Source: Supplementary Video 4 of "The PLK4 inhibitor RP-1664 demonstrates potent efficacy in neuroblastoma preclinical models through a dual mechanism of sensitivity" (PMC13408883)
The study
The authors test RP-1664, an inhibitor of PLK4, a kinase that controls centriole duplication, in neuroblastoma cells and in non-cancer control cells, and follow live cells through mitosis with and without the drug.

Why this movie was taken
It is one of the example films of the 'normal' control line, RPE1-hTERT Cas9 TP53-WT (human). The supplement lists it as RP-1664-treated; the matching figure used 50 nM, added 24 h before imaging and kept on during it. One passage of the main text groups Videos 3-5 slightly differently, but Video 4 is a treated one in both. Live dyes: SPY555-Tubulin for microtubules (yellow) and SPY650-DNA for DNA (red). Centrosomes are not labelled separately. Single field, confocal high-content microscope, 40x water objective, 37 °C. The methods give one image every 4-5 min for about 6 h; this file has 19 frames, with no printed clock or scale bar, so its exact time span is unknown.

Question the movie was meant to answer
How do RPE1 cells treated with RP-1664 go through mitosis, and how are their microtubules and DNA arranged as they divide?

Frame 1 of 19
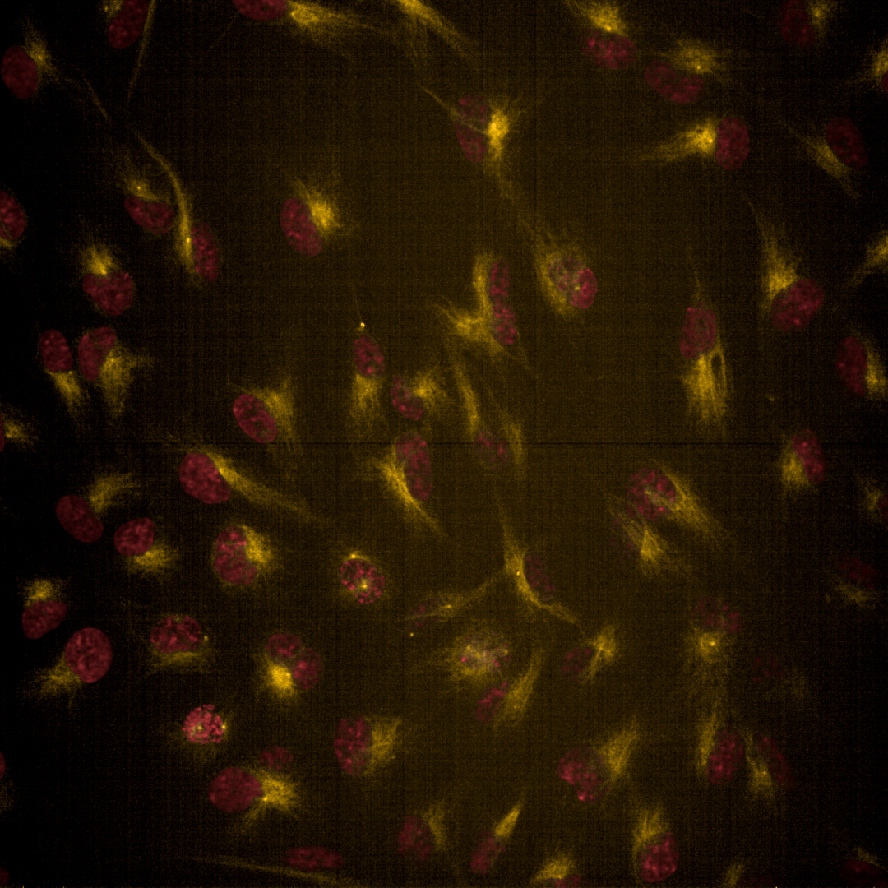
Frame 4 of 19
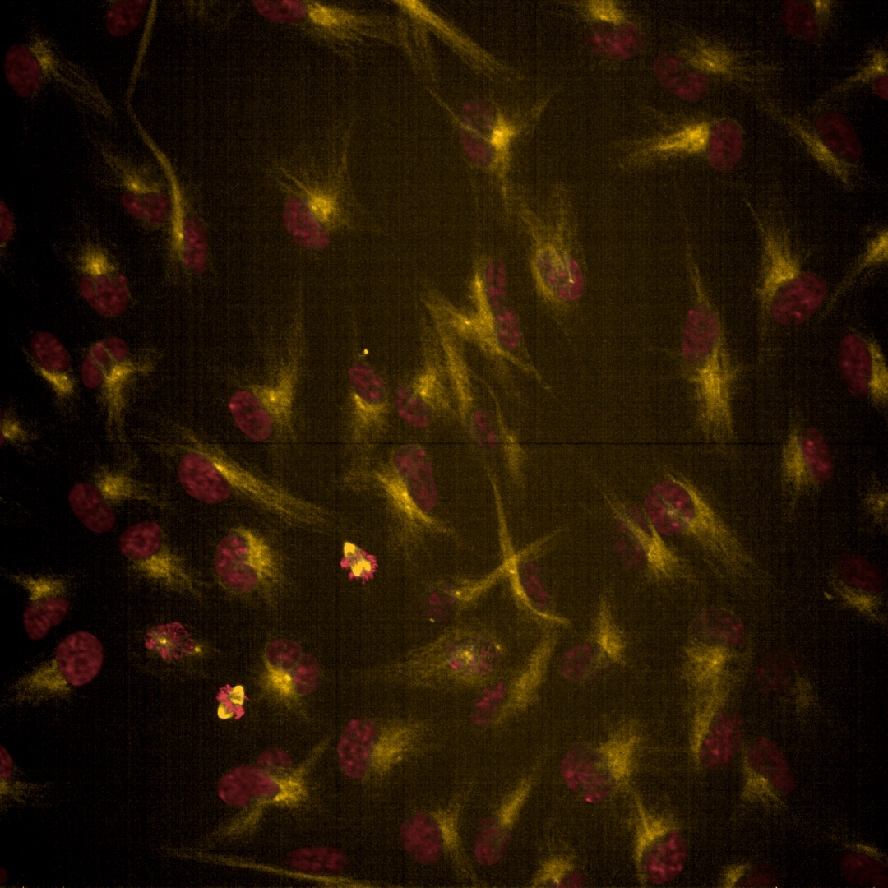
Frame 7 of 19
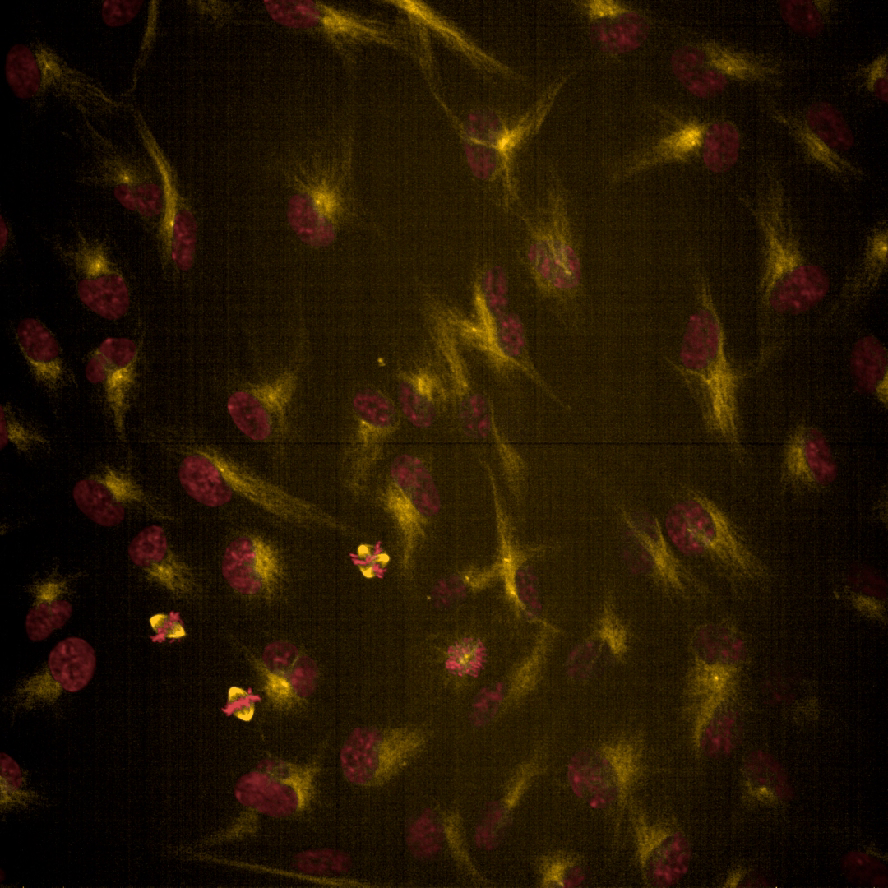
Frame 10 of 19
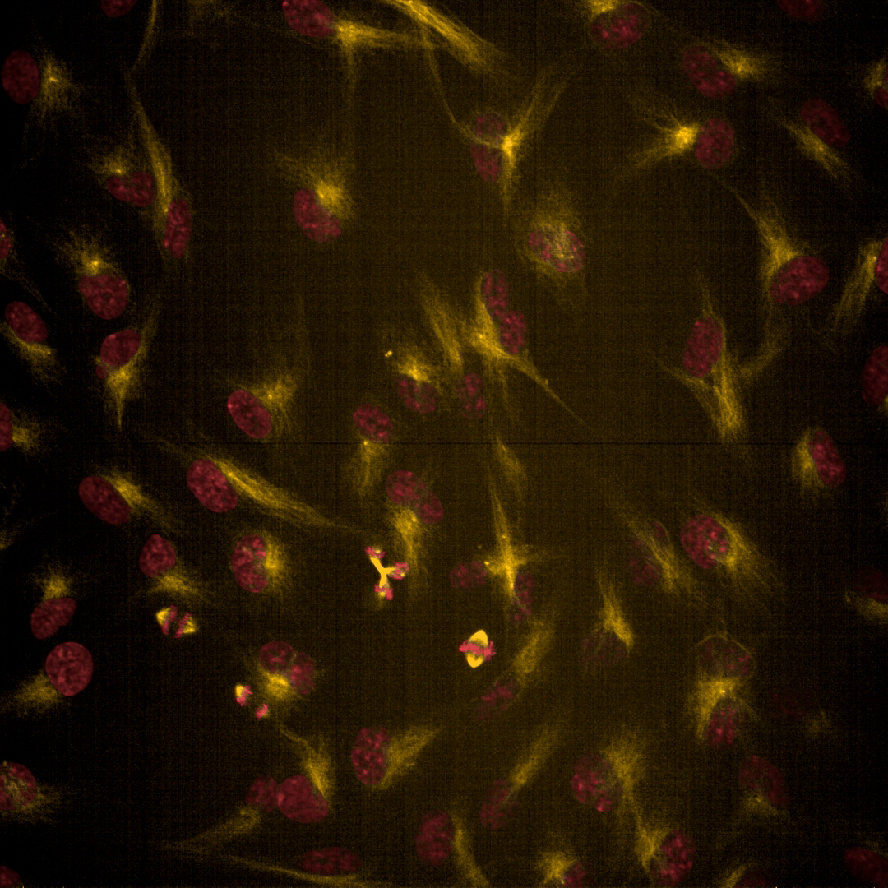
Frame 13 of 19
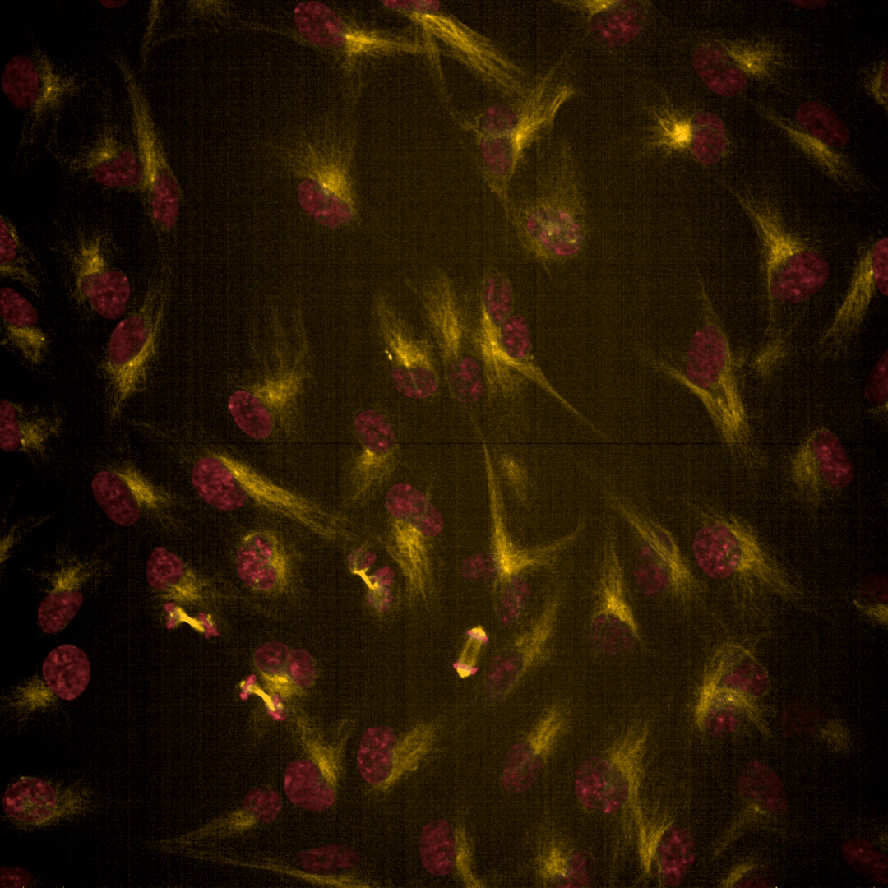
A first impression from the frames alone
The two poles that started close together may be the same two whose products reunite after anaphase. Seen: in frame 4 one pole sits alone opposite a broad two-lobed mass. The lobes open into separate poles in frames 5-7, and chromatin goes three ways in frame 8. In frames 11-12 one mass stays alone while the two on the other side lie side by side, and their tubulin foci merge into one. Inference: if the spindle did not rotate much, the late pair descends from the early close pair. The cell would then split one organising centre late and put it back together in one daughter. That would favour a split centrosome or two incompletely separated ones over three independent centrosomes. Established: partial PLK4 inhibition can amplify centrioles in RPE1, so true extra centrosomes remain possible. Pole identity was not traced through every step.

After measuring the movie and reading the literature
Close pole pair comes back together after division
In one drug-treated cell that divided three ways (1 of 1 that could be followed), the two spindle poles that lay side by side before the spindle formed are the same two whose DNA and microtubule centres came back together afterwards, probably in one two-nucleus daughter, an outcome already known for three-way divisions.

Three tests that the wider claim needs cannot be run: a centriole label to tell a split centrosome from two, a membrane label to prove a binucleate daughter, and a set of tripolar cells. What follows is 1 of 1 trackable cell.

A treated RPE1 cell divides in three, and the first reader suspected that the poles starting close together are those whose products reunite. They are. While chromosomes condense, the cell has one upper microtubule focus and a lower doublet 5-6 pixels apart. The doublet opens to 23 pixels by frame 7 and forms two of three anaphase poles. In 9 of 9 steps the same identities fit best, and any assignment moving the upper pole costs 43-65 pixels more. Neighbouring spindles turn at most 36 degrees per frame over 19 steps, while a swap needs at least 109. Against this, triangle shape alone is nearly neutral in frames 5-8, so there the identity depends on limited rotation. The two members of the pair cannot be told from each other, which does not affect the claim. In frame 11 they are 10 pixels apart, in frame 12 one focus sits near their midpoint, and one main aster follows. Weak second maxima in frames 15-18 mean 'merged' is at the resolution limit.

The likely cause is ordinary for this drug, but inferred. At 50 nM, RPE1 cells gain extra centrosomes, and PLK4-made siblings are linked until they separate in mitosis. A pair that separates without re-clustering gives a third pole. Baudoin et al. had already reported that tripolar RPE-1 divisions often put two poles' DNA into one binucleate daughter, and that close poles likely do so. Against a full extra centrosome: the figure is at 48 h and this movie at about 24 h, and a neighbour began with three separated foci.

The preference for a split centrosome does not follow. The doublet precedes the spindle, so no pole split late, and a split centrosome predicts the same path as two linked ones. Disengagement is known in RPE1 after mitotic delay. General telophase movement toward the bridge could explain the reunion without memory of origin.

The same cell is the 'Multipolar segregation' row of Fig. 5A. Supplementary Fig. 3 shows CHP134 only. The passages read do not discuss pole spacing or reunion. Chance alone would give this match one time in three. I score it as a well-tracked new example of a known outcome; whether early spacing predicts pairing is untested.

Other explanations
1. One ordinary centrosome split by premature disengagement or fragmentation (about 25%). For: near-equal foci 5-6 px apart, only about 24 h of drug, and disengagement occurs in RPE1. Against: there it follows mitotic delay; here the doublet is present at mitotic entry. Not excluded.
2. Late pair includes A (under 3%). Against: 43-65 px cost margins, and a rotation of at least 109 deg needed against a maximum of 35.7 deg in 19 neighbour steps. For: triangle shape alone is nearly neutral in f5-8.
3. Late convergence reflects only a general move of centrosomes toward the bridge in telophase, without memory of origin. Compatible with everything seen; cannot be separated with one cell.
4. 'Merging' is projection or loss of one aster (about 25% for that step). For: weak second maxima in f15-18, clipping, no z. Against: f12 focus near the midpoint.
5. B and C products are separate touching cells (about 15%). For: no membrane label. Against: no bridge seen between them and one main aster.

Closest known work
Nearest: PMC7250578 (passages opened; Baudoin 2020). Same: tripolar and tetrapolar divisions of newly tetraploid DLD-1 and p53-null RPE-1 often enclose two or more poles' DNA in one daughter, giving binucleate cells; a legend says proximity of two poles will likely give two daughters instead of three; Chen 2016 and Wheatley & Wang 1996 are cited. Differs: extra centrosomes from cytokinesis failure, proximity judged at ana/telophase in fixed cells. Left as new: following the pair from a pre-spindle doublet to its reunion, in 1 cell, under a PLK4 inhibitor.
PMC10883960 (passages opened): PLK4-induced siblings are linked and separate in prometaphase; U2OS overexpression, no daughter pairing in the passages read.
PMC5474744 (passages opened): disengagement in RPE1 after mitotic delay; separated centrioles can zip back through HSET.
PMC2893098 (passages opened): centriole movement in cytokinesis, usually toward the bridge along the nuclear envelope.
PMC2719800 (abstract only): multipolar spindles are common early but multipolar anaphases rare, through pole coalescence; here reunion follows anaphase.

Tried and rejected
Rotation swapping A: rejected by cost margins and the 19-step neighbour control, though shape alone is nearly neutral in f5-8. Separating B from C individually: fails under small position error. Spacing rule in CHP134: untestable. Doublets at normal poles: the one measured DMSO prophase cell (other5, three frames) gave a weak second peak in f1 and f3 (15-17 beside 43-56) and none in f2, against 51 beside 53 here in f2; but our f1 doublet is uneven too (24 beside 59), and one control cell is few. Neighbour with three separated foci divides in two: extra foci arise without close pairing. Mis-centred crops and window-dependent chromatin sums not used.

